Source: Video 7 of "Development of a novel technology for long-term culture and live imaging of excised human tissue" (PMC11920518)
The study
The authors keep pieces of excised human abdominal skin alive by infusing culture medium through microneedles inserted from the epidermal side, and film cells and fibers inside the tissue by confocal microscopy.

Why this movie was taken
It is part of the description of the epidermal–dermal junction and the dermis in unfixed skin. No genetic modification is used; live dyes label the cells. Blue: cell nuclei. Green: cell membranes. Red: mitochondria and the autofluorescence of elastic fibers. (If this is Video 8, green is instead elastin and collagen autofluorescence, and red is mitochondria only.) Single merged panel. The printed clock (h:mm:ss, lower right) runs from 0:00:00 to 48:00:02 over 65 frames, about 45 min per frame on average. Scale bar 5 µm.

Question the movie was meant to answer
Do the elastic fibers in the dermis change in shape, length or arrangement over time, and if so, where and in what direction?

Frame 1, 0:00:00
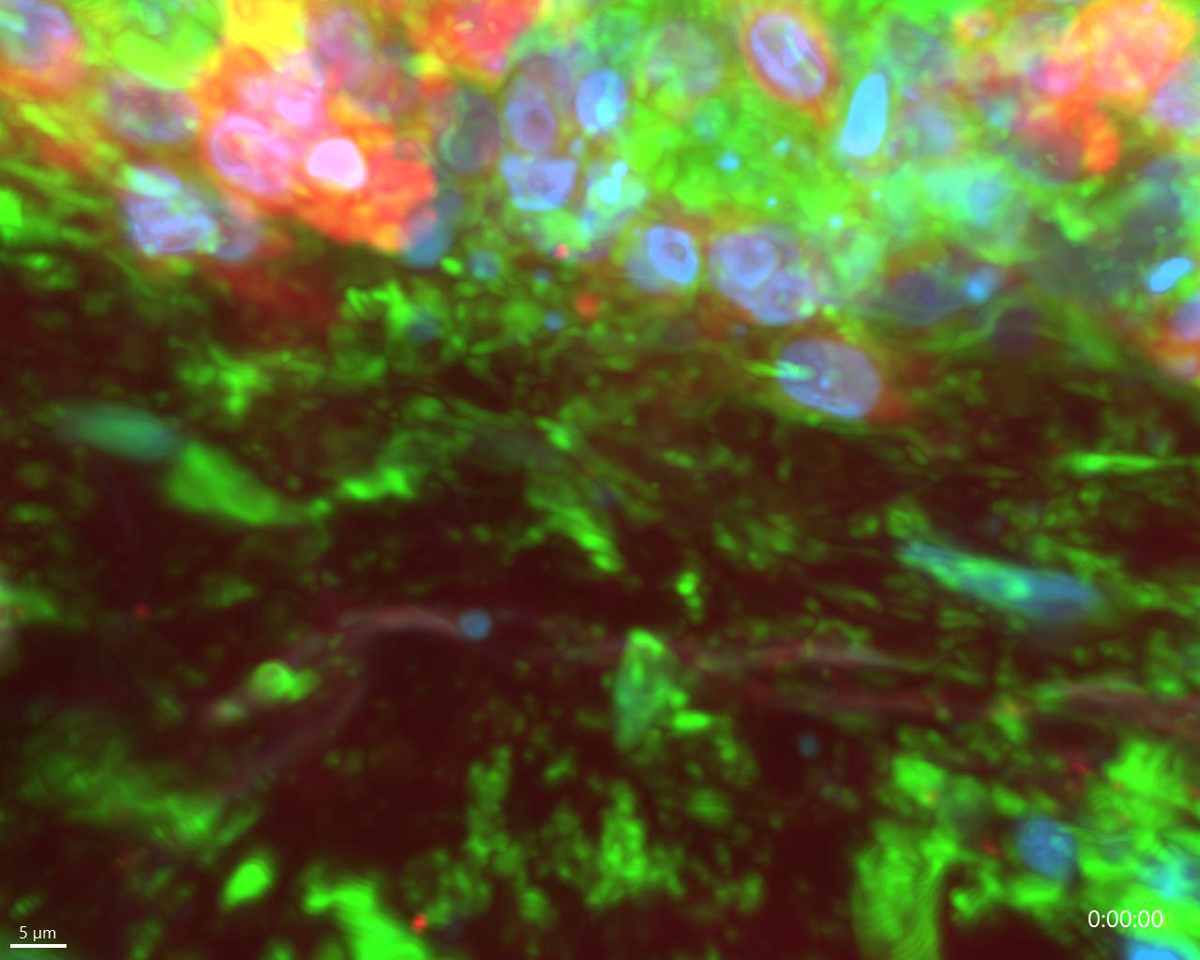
This is the epidermal–dermal junction of excised human skin, kept alive by medium infused through microneedles. Keratinocytes pack the epidermal side, and the lowest of them normally anchor to the basement membrane and renew the layers above. Beneath lies the dermis, where sparse fibroblasts maintain a matrix of collagen, which resists stretch, and elastic fibers, whose cross-linked elastin on fibrillin microfibrils gives recoil. Elastin turns over very slowly, so any change over 48 h would more likely reflect altered tension, swelling or cell pulling than new synthesis. The experiment asks whether, and in which direction, these fibers move or reshape.

At the start the two compartments are distinct. Most epidermal nuclei are oval with internal structure, and several clusters carry strong mitochondrial-dye signal, suggesting polarized mitochondria, although melanin or other autofluorescence could add to it. A few small, uniformly bright nuclei may be condensed, dying cells or immune cells. In the dermis, elongated cells, probably fibroblasts, lie among granular membrane-dye signal that may include debris or dye bound to matrix. Faint, wavy, seemingly branching strands, likely elastic fibers, run roughly parallel to the junction. Their waviness suggests slack, perhaps because excision released the skin's resting tension. One frame cannot show whether they are moving.

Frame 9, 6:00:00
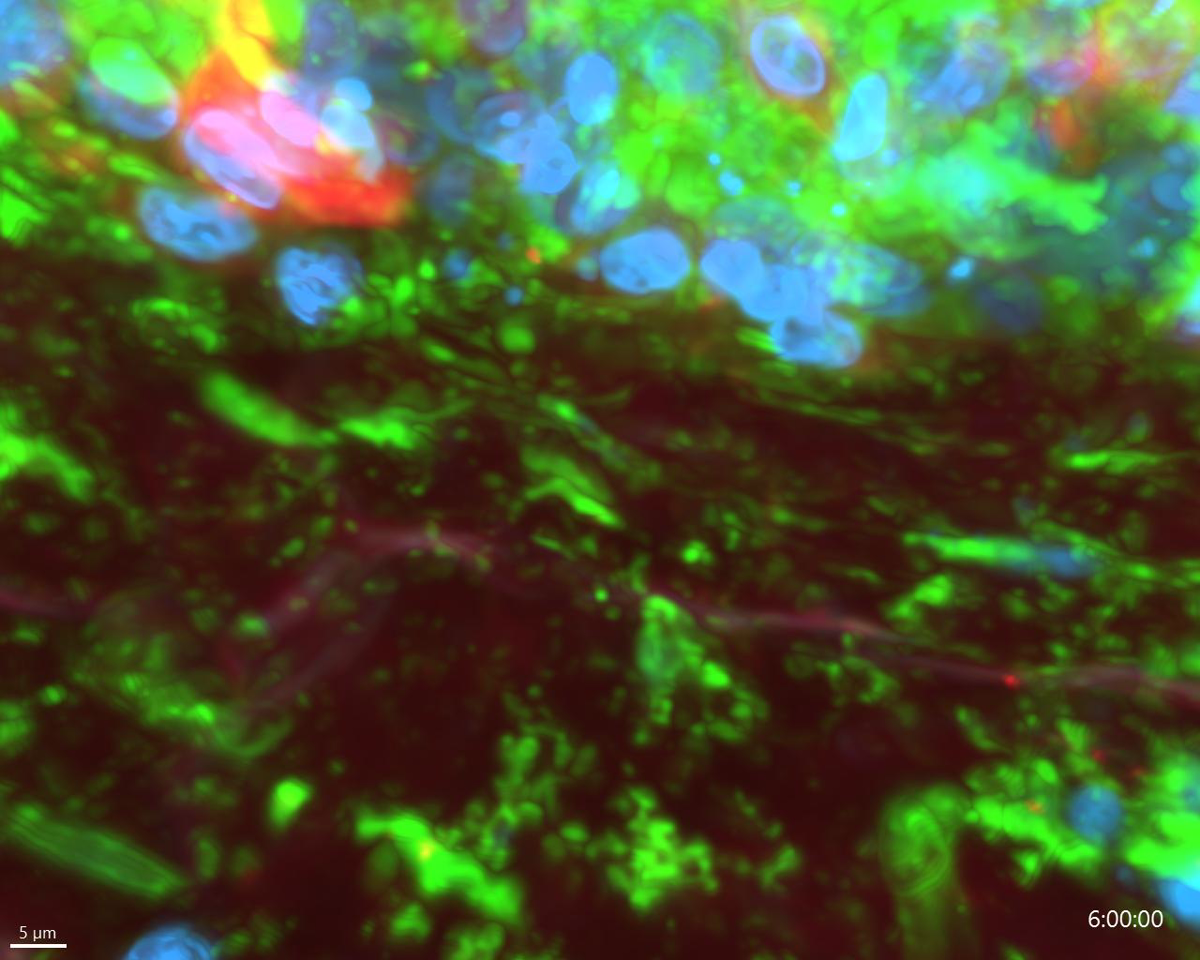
The superficial dermis is being carried toward the epidermis, so the space between them narrows. The shift is already visible by 1:30 and mostly complete by 3:45, then nearly stalls to 6:00; its onset is unresolved, because the 0:45 image repeats the first one. The arched part of the elastic fiber rises about 6 µm, its far end only about 3 µm, tilting the strand but keeping its arch. Nearby dermal cells and matrix shift with it while many upper epidermal nuclei hold position, suggesting tissue deformation from hydration, released tension or settling around the microneedles rather than fiber remodeling. The lowest epidermal nucleus also rises 3–4 µm, closing up against the nuclei above it. Tilt or a changed optical section could mimic part of this, including the strand's clearer outline.

A nucleus appears just beneath the mitochondria-rich cluster by 2:15 and goes from lobed to oval to compact and folded while staying nearby. It may belong to an immune cell squeezing through matrix, though partial entry into the plane is possible. Mitochondrial signal fades in many epidermal cells but persists in that cluster; depolarization, bleaching and dye redistribution cannot be separated.

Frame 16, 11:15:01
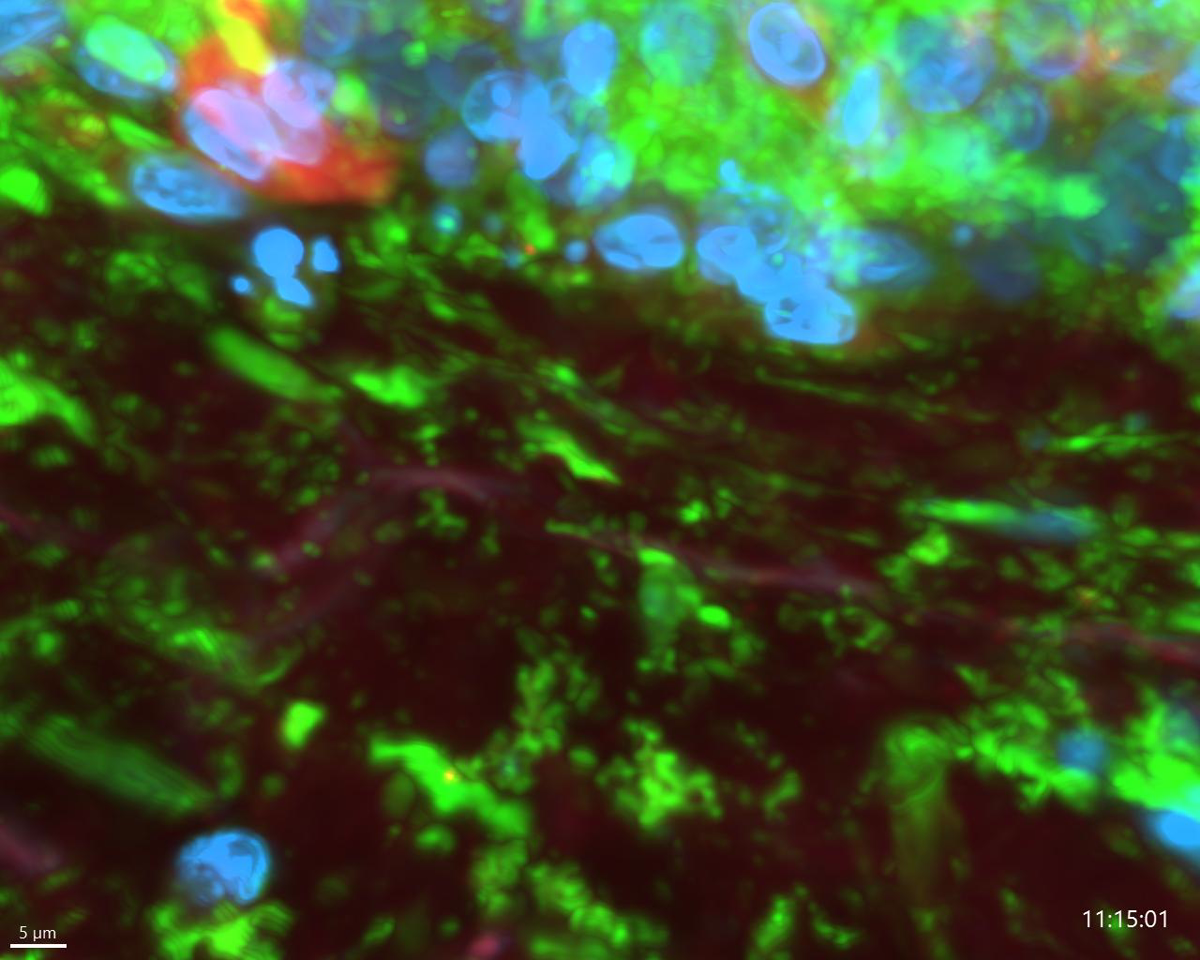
A cell just beneath the epidermis appears to die by apoptosis. Its nucleus stays active in shape until 9:00, going from folded to triangular to elongated and back, consistent with a cell probing or squeezing through matrix. By 9:45 the chromatin is compact and scalloped, and by 10:30 it has split into unequal fragments, which are smooth, dense balls at 11:15. The cell's mitochondrial-channel signal nearly doubles between 9:00 and 10:30 and drops back by 11:15, while the surrounding matrix does not change, so the whole cell, not only its nucleus, passes through a brief crisis or activation. Caspase-driven chromatin condensation could produce this within about an hour, but nothing here reports caspases, and a motile cell drawing its nucleus into lobes remains possible. Neighbouring nuclei stay intact, so the event is local; its trigger and the cell type remain unknown.

The dermis pauses until about 7:30, then moves steadily toward the epidermis again. Deep cells rise about 7 µm, the elastic fiber's arch 5–6 µm, its far portion about 4 µm and the lowest epidermal nuclei about 2 µm. This gradient indicates compressive tissue strain, with the fiber carried along and its arch retained. A deeper dermal nucleus rises with the matrix but also shifts sideways and changes shape, perhaps migrating.

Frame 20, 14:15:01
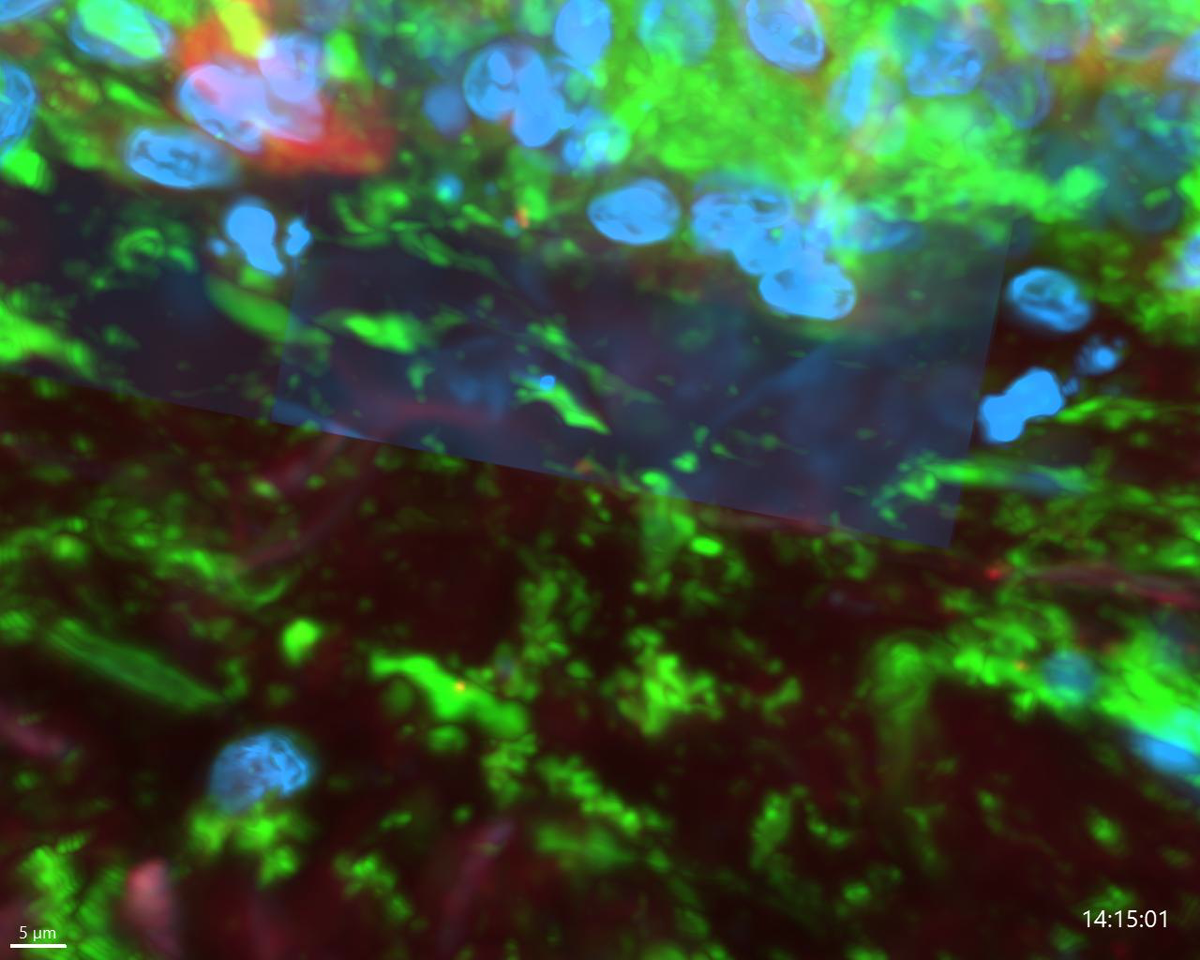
The dermis keeps moving steadily toward the epidermis. The elastic fiber's arch rises about 6 µm, deep cells 8–9 µm and the lowest epidermal nuclei about 2 µm. The fiber keeps its arch while tissue above it shortens, and deeper fiber-like strands enter from below, so passive transport by compressive strain still fits better than remodeling.

The deep dermal cell now looks more clearly motile: its folded nucleus steps sideways by 12:00, then returns past its start by 12:45, while nearby matrix barely shifts laterally. Attached membrane signal follows, consistent with a fibroblast or macrophage probing the matrix.

The subepidermal cell's fate is open. Its chromatin stays dense and smooth, never regaining the texture it had before it broke up, which fits apoptosis. The pieces also regroup into a lobed mass at 12:45 and part again, inside a rounded cell body that still holds mitochondrial-channel signal, so a living cell with a segmented nucleus, such as a granulocyte, is also possible.

An oval nucleus and a dense, lobed one appear beneath the epidermis at 14:15, but a straight-edged image patch arrives simultaneously, so their migration cannot be inferred.

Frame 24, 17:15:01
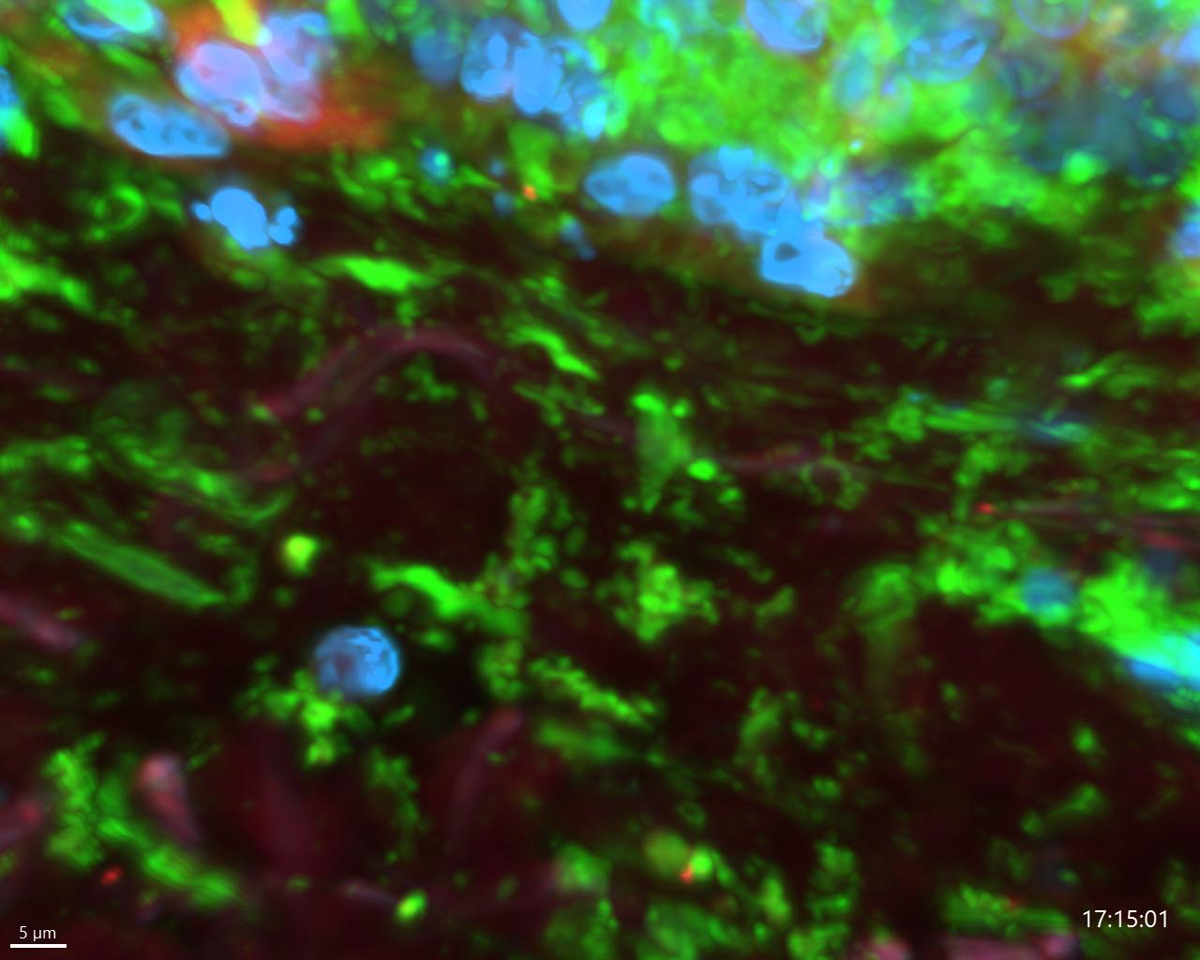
The dermal matrix keeps compacting beneath the epidermis while one deep cell travels through it. Over 3 h, deep fiber-like strands rise 8–10 µm, mid-dermal cells 7–8 µm, the elastic fiber's arch 6 µm and the lowest epidermal nuclei 2–3 µm. The tissue just under the epidermis therefore shortens most, pressing its membrane-labelled strands together. The fiber keeps its arch, so it is still being transported rather than visibly remodeled; fluid loss or needle settling are possible drivers.

The deep cell rises with the matrix but also advances about 8 µm sideways, mostly between 15:00 and 16:30, as its folded nucleus narrows and then rounds. Neighbouring matrix barely shifts sideways and its membrane signal trails behind, which strengthens the case for active migration, probably by a macrophage or fibroblast.

The subepidermal nucleus stays as dense lobes and beads that shift slightly and drift about 1 µm sideways, which does not separate a granulocyte from a cell fragmenting late in apoptosis. The two nuclei that appeared at 14:15 vanish with the image patch, so they were probably artifacts.

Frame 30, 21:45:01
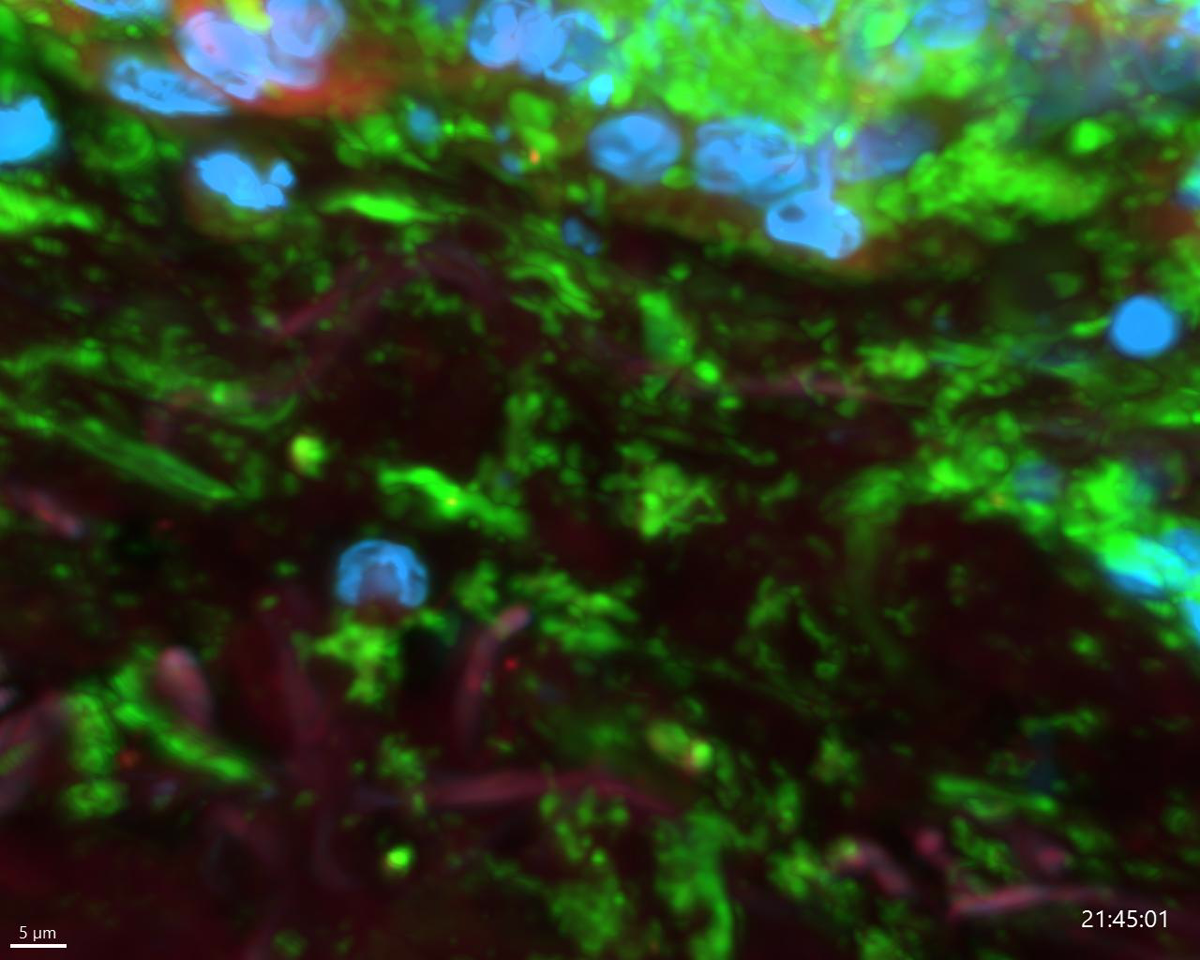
The dermis keeps compacting against the epidermis, now more slowly, and one elastic fiber begins to fold. Two abrupt upward shifts, before 19:30 and 21:45, carry the epidermis too, so they are whole-tissue movement or drift. Relative to the lowest epidermal nuclei, which rise 3–4 µm, the elastic fiber's arch gains about 3 µm and deeper strands 5–6 µm. The arch and the steep deep strands keep their angle. The branch descending from the arch does not: by 21:00 it runs flatter and ends in a hooked bend, giving an S-shaped course. A slack fiber squeezed lengthwise would buckle in this way, so the shape change fits compaction without new elastin.

The deep cell advances 2–3 µm sideways by 18:00, then largely pauses. Its nucleus becomes horseshoe-shaped around a pocket of mitochondrial-channel signal, favouring a monocyte or macrophage over a fibroblast.

One nucleus at the epidermal base draws out a thin stalk toward the epidermis, perhaps from a cell squeezing between keratinocytes. A smooth, round, 6 µm nucleus appears abruptly beneath the epidermis at 21:00 and persists; it could be a lymphocyte or pyknotic cell that entered the plane, so its arrival route is unknown.

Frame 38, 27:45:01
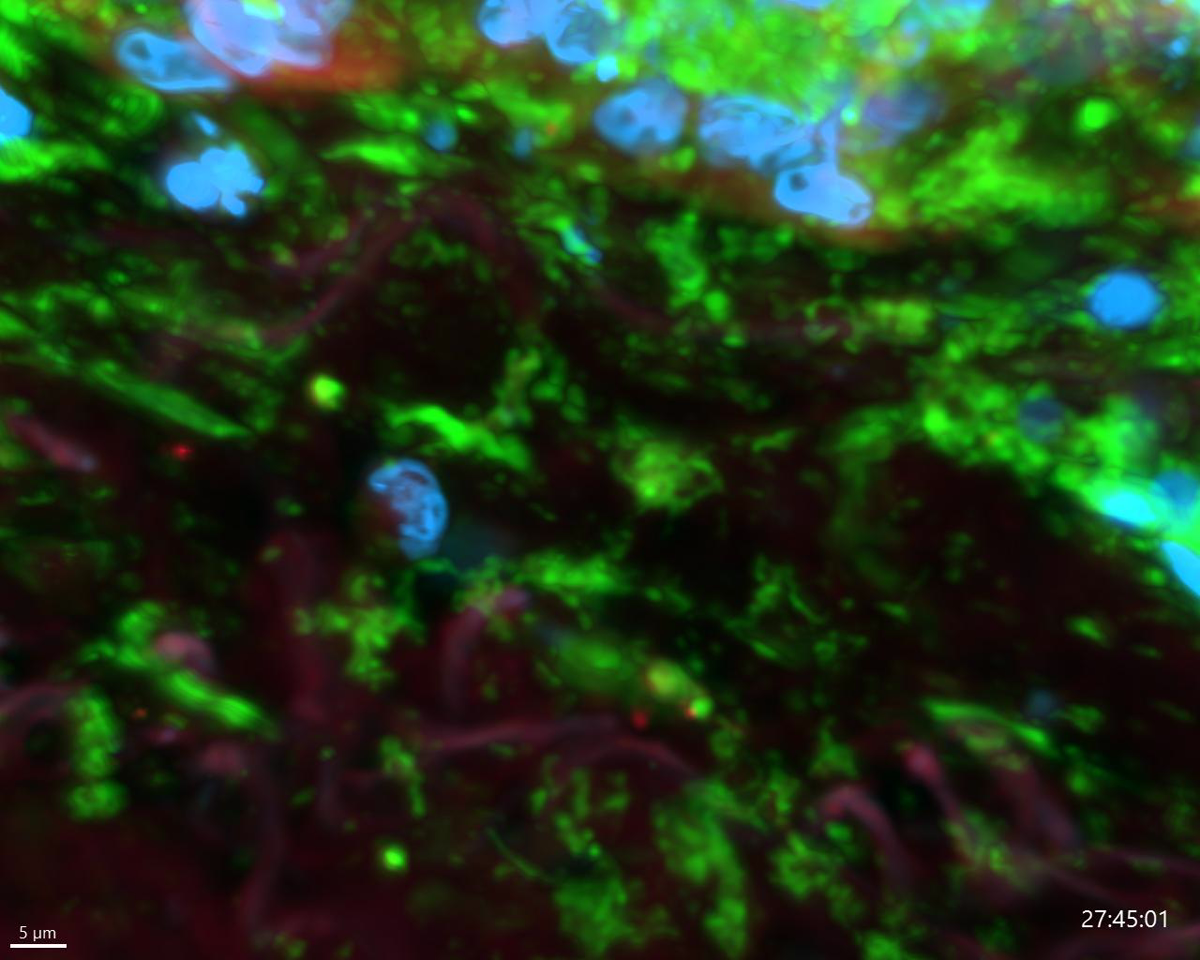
The dermis is no longer moving as one compressing block. After pausing until about 24:00, the epidermis rises nearly 3 µm, the elastic fiber's arch about 5 µm and mid-dermal matrix 5–6 µm, so part of this is whole-tissue movement. Much of the deep matrix now lags, rising only 0–2 µm, while fibers deep on the other side still rise about 3 µm or more. Strain is therefore uneven, with local stretching below the compacting zone rather than a simple depth gradient. The arch and the hooked bend of its descending branch persist, still favouring transport and folding over remodeling.

The deep cell backs up 1–2 µm, then returns, making little net progress relative to matrix. Its horseshoe nucleus swings roughly a quarter turn around the mitochondrial-channel pocket, suggesting cytoskeletal repolarization.

The segmented subepidermal nucleus moves about 3 µm sideways after 25:30, against its surroundings, which supports a motile granulocyte-like cell; a small piece now appears separate, so fragmentation remains possible. The round nucleus becomes slightly oval and drifts about 2 µm against nearby matrix while keeping its size, which fits a lymphocyte but does not exclude a pyknotic cell carried passively. The stalked basal nucleus makes no progress, weakening the squeezing interpretation.

